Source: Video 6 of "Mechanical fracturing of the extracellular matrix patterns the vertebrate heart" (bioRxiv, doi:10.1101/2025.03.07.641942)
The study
The authors image hearts of living zebrafish embryos and combine this with computer modelling, to ask what determines where single muscle cells leave the wall of the ventricle, and what roles heartbeat, tissue shape and the matrix under the muscle layer may play.

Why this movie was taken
It provides the nuclear positions from which movement of the heart muscle wall is measured. The embryo is 48 hours post-fertilization (hpf), with no treatment stated. Cyan is myl7:H2B-mScarlet, which marks cardiomyocyte (heart muscle) nuclei. Single panel: a maximum intensity projection of a 3D stack. Each depth was filmed separately at 100 frames per second (10 ms exposure) on a spinning disk confocal, and the depths were then aligned to the heartbeat with Beatsync. Thin coloured lines appear to be the nuclear tracks made in Imaris; their colour code is not stated. No clock is printed, and many file frames are repeats (about 21 of 162 are distinct). Scale bar 30 µm.

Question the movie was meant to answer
How do heart muscle nuclei move during the heartbeat, and does the movement differ from place to place?

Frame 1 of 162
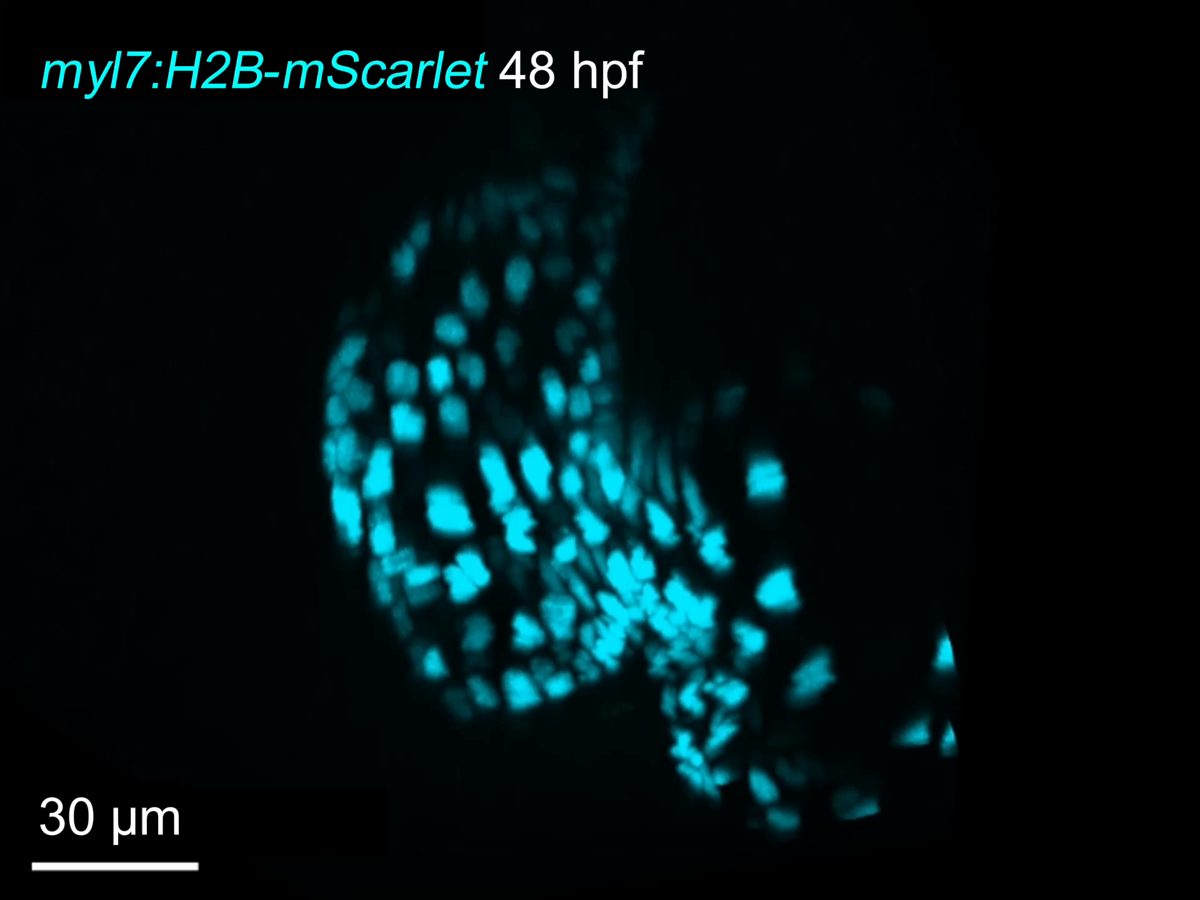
This is the two-chambered heart of a 48 hpf zebrafish embryo, seen through its cardiomyocyte nuclei, because the myl7 promoter drives histone-bound H2B-mScarlet only in heart muscle. The large curved, nucleus-rich chamber is the ventricle, with its outer curvature bulging away from the atrium and its dimmer far end narrowing toward the outflow tract. Small, elongated nuclei crowd the waist where the ventricle meets the atrium, as expected for the atrioventricular canal, while the atrium beyond has widely spaced nuclei, fitting a thin wall of spread-out cells.

At this stage, other work shows a ventricular wall mostly one muscle cell thick, lined by endocardium across a layer of extracellular matrix, neither labelled here. Pacemaker cells at the venous end start each beat; the excitation crosses the atrium, is delayed at the canal, then sweeps the ventricle. Around this age, single cardiomyocytes begin to leave the outer-curvature wall to form trabeculae. Nuclei riding with the wall can show whether some regions are displaced or stretched more than others.

The ventricle is rounded and open, its nuclei separated along the outer curvature, so it is probably at least partly filled, but one frame cannot fix the phase. Because the projection overlays near and far walls, crowding in it need not mean multilayering.

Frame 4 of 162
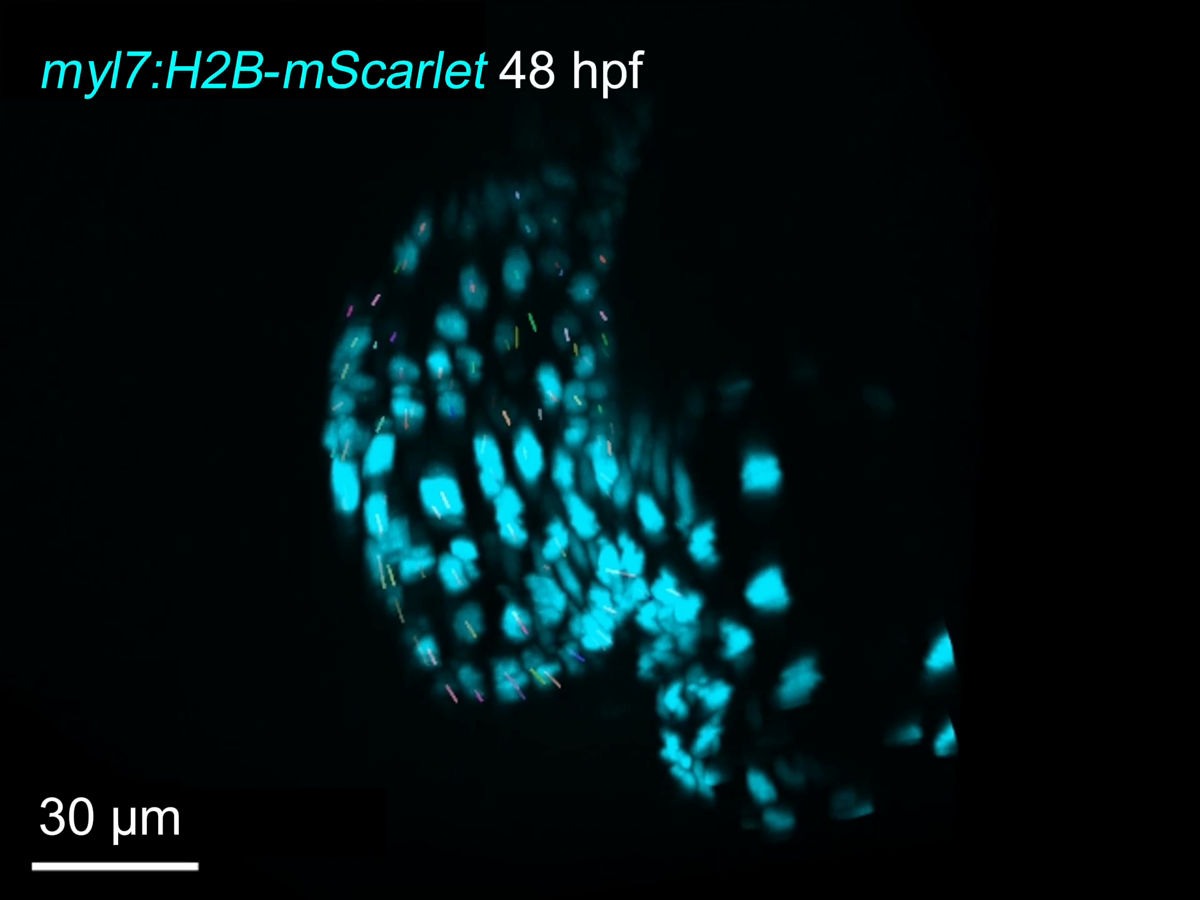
The ventricular wall moves in a pattern that fits early contraction. It was probably already contracting when the sequence opened, because many canal-side nuclei are drawn out along the chamber from the first frame, as if caught in motion. All the displacement comes in one step after an unchanged stretch that is just repeated file frames, so it says nothing about a rest period.

Cardiomyocyte nuclei in the half nearest the atrioventricular canal shift about 3 µm toward the outflow end, a few on the outer curvature somewhat more, while those near the outflow move only about 1 µm. The newly drawn tracks are correspondingly longer toward the canal. That gradient means the chamber shortens slightly along its length, rather than being carried along as a rigid body, and its outer edge has barely moved inward.

Canal and large atrial nuclei also shift 1–3 µm toward the ventricle, by unequal amounts, so gaps between neighbouring large atrial nuclei widen by about 3–8%, as if the contracting ventricle were drawing out the atrial wall. Atrial refilling, passive recoil or whole-heart rocking could contribute, and motion in depth is hidden.

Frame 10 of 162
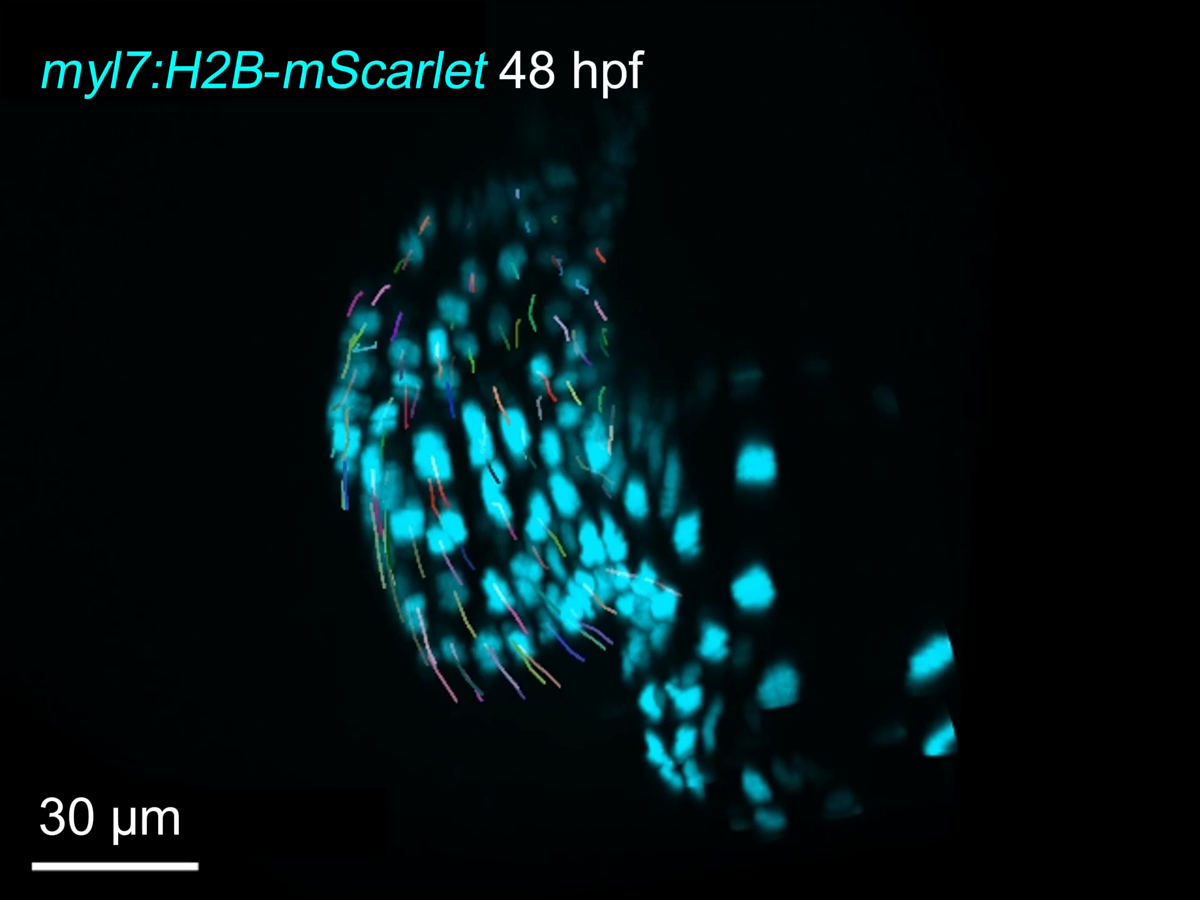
The ventricle is still contracting, mostly by shortening along its long axis. Cardiomyocyte nuclei of the canal-side half and mid outer curvature travel another 6–8 µm toward the outflow, in two steps of similar size, while nuclei nearest the outflow move only about 2 µm. A large mid-wall nucleus closes by roughly 15% on one nearer the outflow, but keeps nearly the same distance from most of those behind it. So the shortening shows mainly in the middle of the chamber, with the canal-side half largely carried along.

The chamber barely narrows, so simple inward squeezing does not explain this. Myofibrils are probably pulling the wall toward a relatively anchored outflow end, though twisting in depth could foreshorten the same distances.

Canal nuclei follow by about 4 µm and atrial nuclei by 1–5 µm, the inflow-side ones least, strengthening the idea that the ventricle tows its neighbours. Gaps between neighbouring large atrial nuclei near the canal widen by another 6–12% while the atrium's far and upper margins barely move, so the atrium is being lengthened toward the canal. In the human heart, descent of the annulus between the chambers stretches the atrium in the same way [PMC12241113]. Refilling is the likely result here, but blood is unlabelled.

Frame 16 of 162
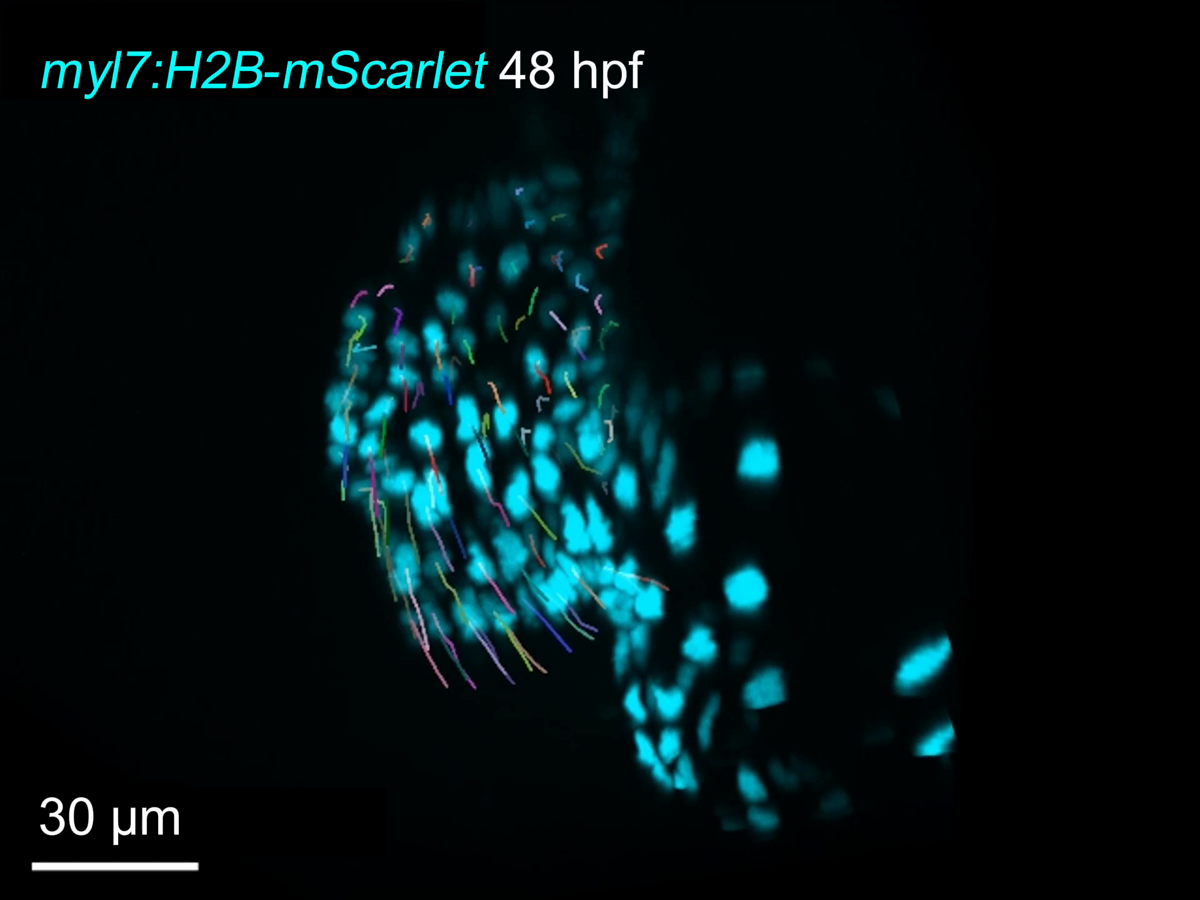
The ventricle is still in systole, and shortening now spreads into the canal-side half that was mostly carried along before. Cardiomyocyte nuclei there travel another 5–8 µm toward the outflow, while the large mid-wall nucleus moves only about 4 µm, so those behind it close on it by roughly 10–20%. The region ahead of it keeps shortening by a similar fraction. The canal-side wall does not clearly slow between the two steps.

Nuclei nearest the outflow move 1 µm or less, and several of their tracks bend sideways, supporting a relatively anchored end. The chamber still barely narrows. Several mid-wall nuclei look shorter and rounder, probably because the wall is compressed or tilted along its long axis, though less motion smear could contribute.

Canal nuclei shift 2–3 µm and large atrial nuclei 1–3 µm, less than before. Most gaps between neighbouring atrial nuclei near the canal widen by a further 4–12%, making roughly 17–30% since the opening frame, while the atrium's outer margin holds still. The canal end of the atrium is therefore being drawn out as the ventricle shortens, which fits continuing refilling, although rotation could exaggerate it.

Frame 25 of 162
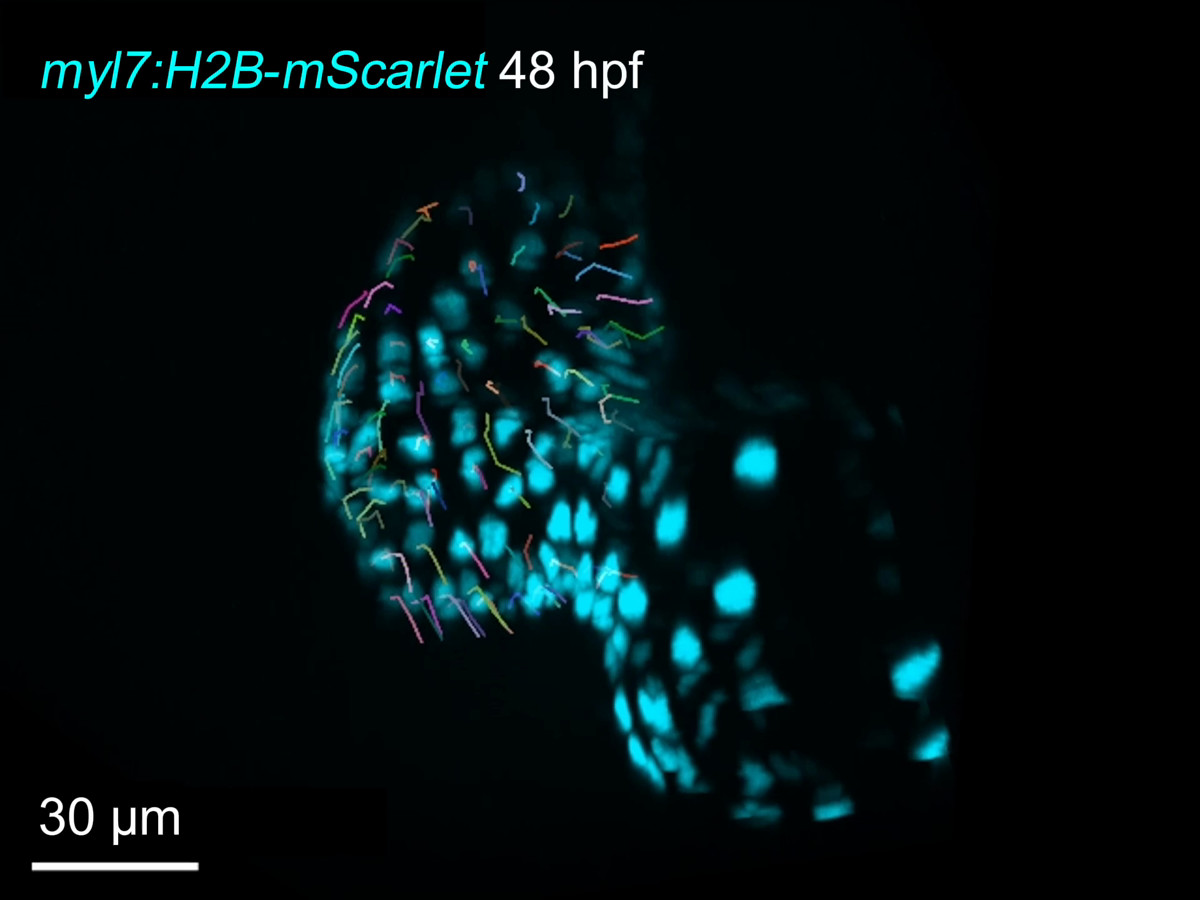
The ventricle changes from shortening to rounding up, and its two halves now behave differently, while the atrium starts its next contraction. Cardiomyocyte nuclei of the canal-side half still advance about 4 µm toward the outflow but also swing 3–4 µm toward the outer curvature, so they keep closing on the mid-wall nuclei, which stall and drift back 1–2 µm. The outflow half spreads sideways instead: nuclei on its atrium-facing side move up to 6–9 µm toward the atrium, starting abruptly, while outer-curvature nuclei there slide outward and toward the canal.

This corrects my "anchored" outflow end, which was only still until now. The projected outline becomes shorter and broader with little net area loss, so shortening alone does not show that the ventricle is emptying. Contraction near the canal may push blood into a still-compliant outflow half, or that half may already be relaxing or filling; rotation could also contribute.

The atrium's upper margin, still through systole so far, draws inward by about 4 µm, and faint nuclei come into view along its far edge. The bright atrial nuclei nearer the canal keep nearly constant spacing, and canal nuclei shift another 3 µm ventricle-ward. Atrial contraction has therefore probably begun at the inflow side, before the canal-side ventricle has finished shortening, as expected if excitation starts at the venous end. Motion of that wall in depth could contribute.

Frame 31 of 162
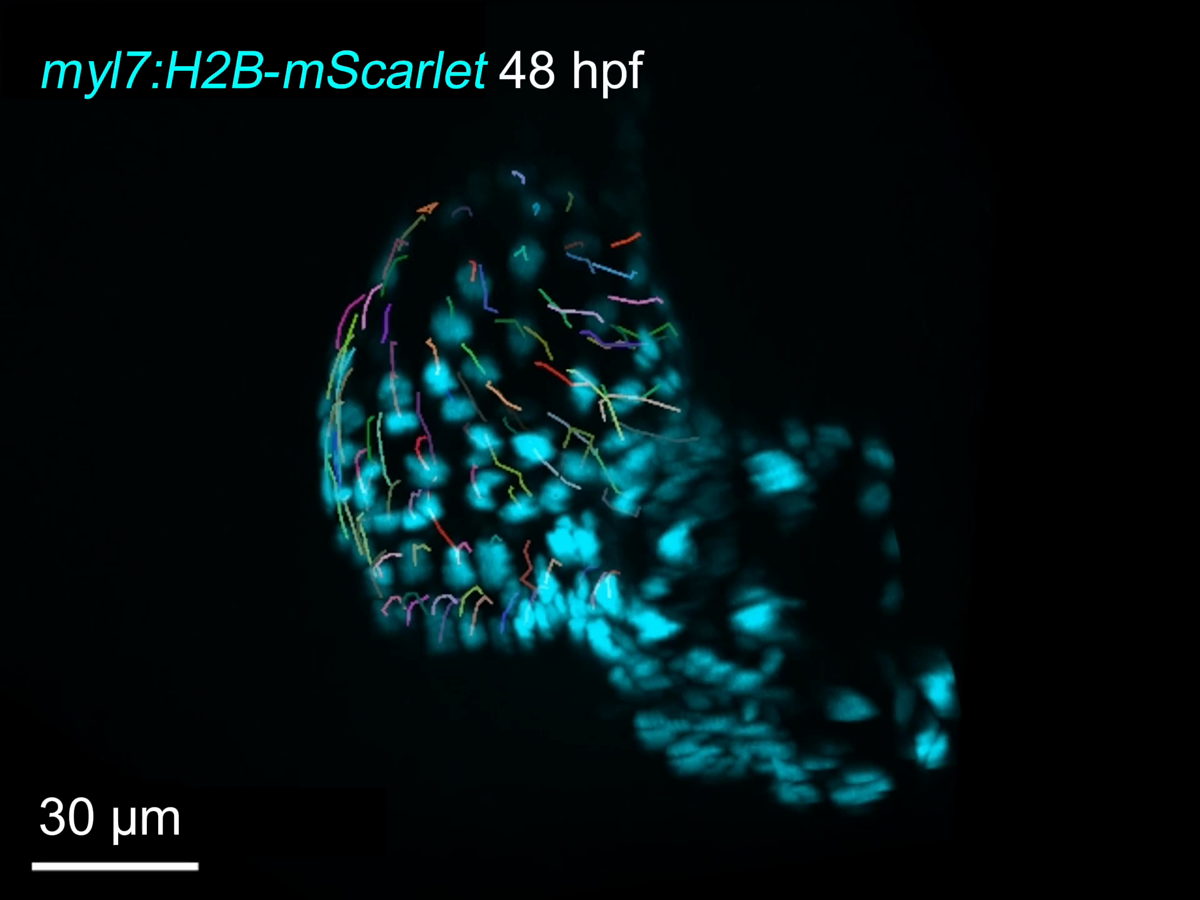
The heart is switching chambers: the ventricle relaxes and fills as atrial contraction spreads toward the canal. The mid-wall and outflow half return first, with mid-wall nuclei moving 3–4 µm toward the canal while canal nuclei hardly move. In the next step the canal-side wall and canal also shift back 4–6 µm. The ventricle lengthens and bulges further on its atrium-facing side, so the outflow half's earlier broadening was probably early relaxation.

The atrium shows an inflow-to-canal sequence. In the first step its upper margin draws in further, by up to 4 µm, as nuclei along its lower wall crowd and turn lengthwise and previously faint nuclei brighten, yet the large nuclei nearer the canal move only about 1 µm. Those start about 4 µm toward the far end in the second step. They do not crowd; several separate by 2–4 µm, so atrial shortening is still uneven or partly hidden in depth. Fast motion may exaggerate nuclear elongation.

Atrial contraction probably now drives blood through the canal, although elastic recoil of the relaxing ventricle may contribute to filling.

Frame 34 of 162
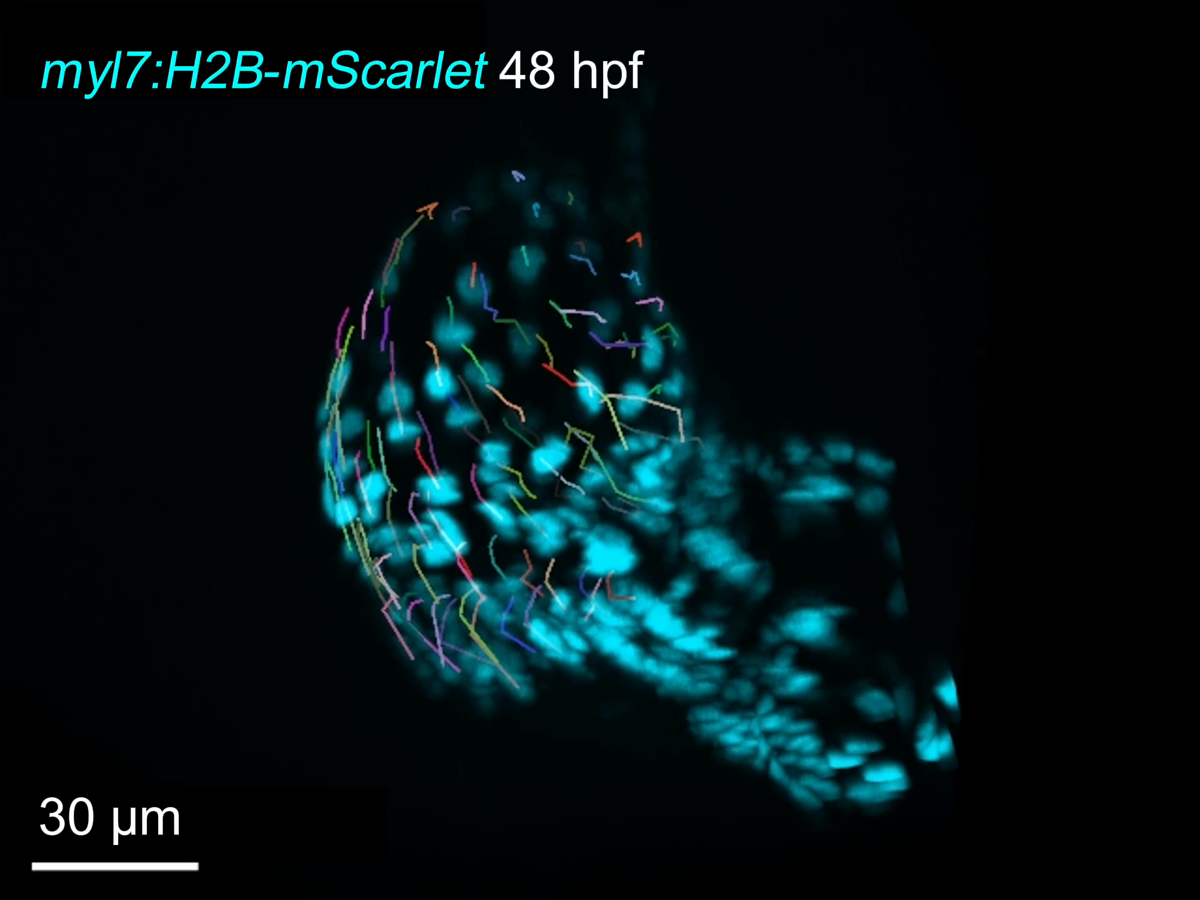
The ventricle now fills in one large step while the atrium visibly shortens. The canal-side wall moves about 10 µm away from the outflow, with several nuclei going further, against 3–4 µm per step in systole. Mid-wall nuclei shift only 1–4 µm and those near the outflow about 1 µm, so the lengthening is concentrated in the canal-side half. The chamber gains length without narrowing, which argues for real filling rather than passive stretch alone.

The large atrial nuclei near the canal move 8–9 µm toward the far end of the atrium, whose nuclei shift only 1–4 µm. One pair closes by roughly a fifth, so the crowding missing in my last note has now appeared. The canal travels atriumward too, reversing its systolic path.

Atrial myocytes are probably both pushing blood into the relaxed ventricle and pulling its canal end toward them; recoil may add to this. Canal nuclei look longer along that direction, through stretch or motion smear.

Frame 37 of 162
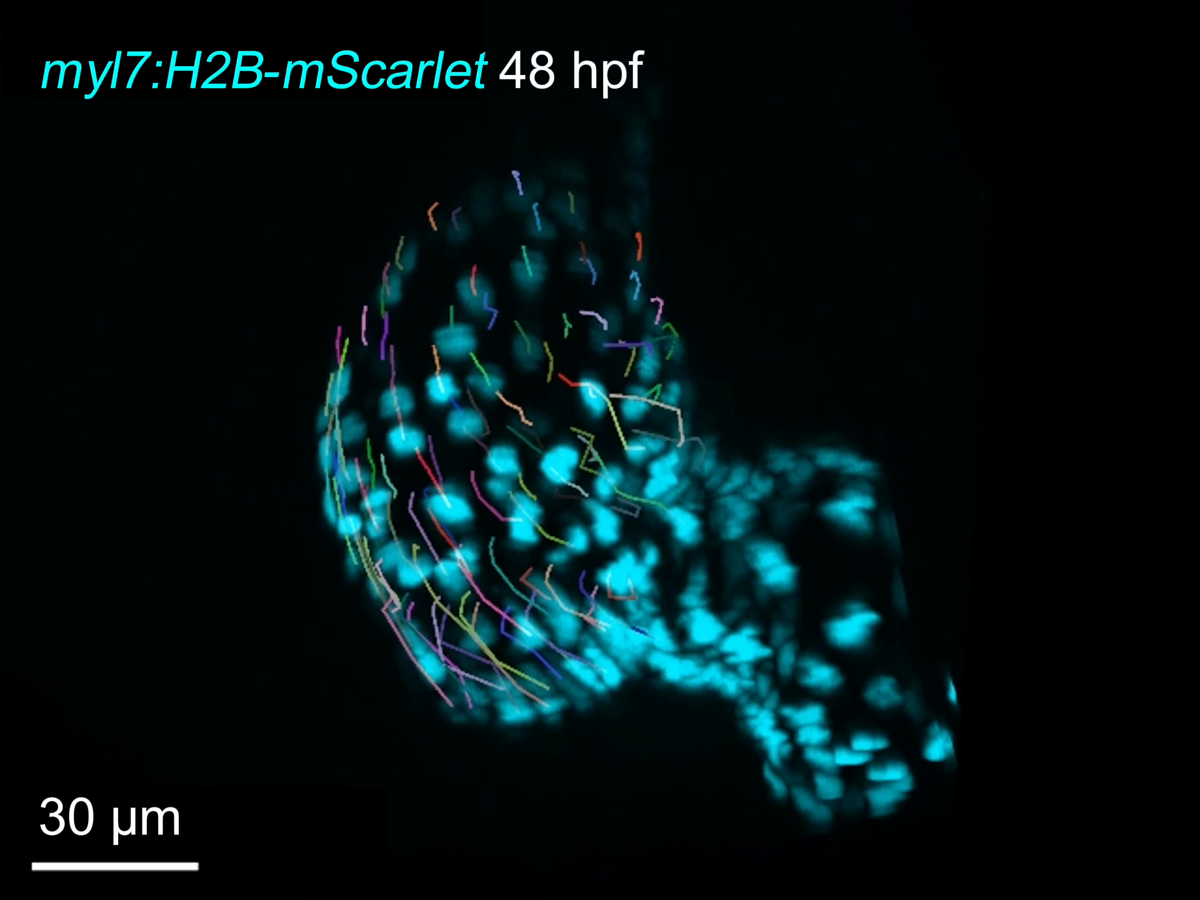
The atrium is still emptying and the ventricle still filling, in a second large step with no clear slowing. Large atrial nuclei nearest the canal move another 7–10 µm toward the far end of the atrium, where nuclei shift only 1–2 µm. One pair closes by about 30%, so the atrium is shortening toward a comparatively fixed inflow side, much as the ventricle shortened toward its outflow.

Ventricular displacement remains steeply graded: about 1 µm near the outflow, 1–4 µm mid-wall and roughly 8–11 µm in parts of the canal-side wall. That wall also swells into a rounder bulge and its nuclei separate, while the chamber keeps its width. This supports filling that mainly expands the half receiving atrial blood, although atrial pull may still help lengthen it.

The notch between the chambers sharpens as the canal moves atriumward. Many canal nuclei now look shorter and blockier, perhaps because stretch there is easing, although slower motion during exposure or tilt could also explain it.

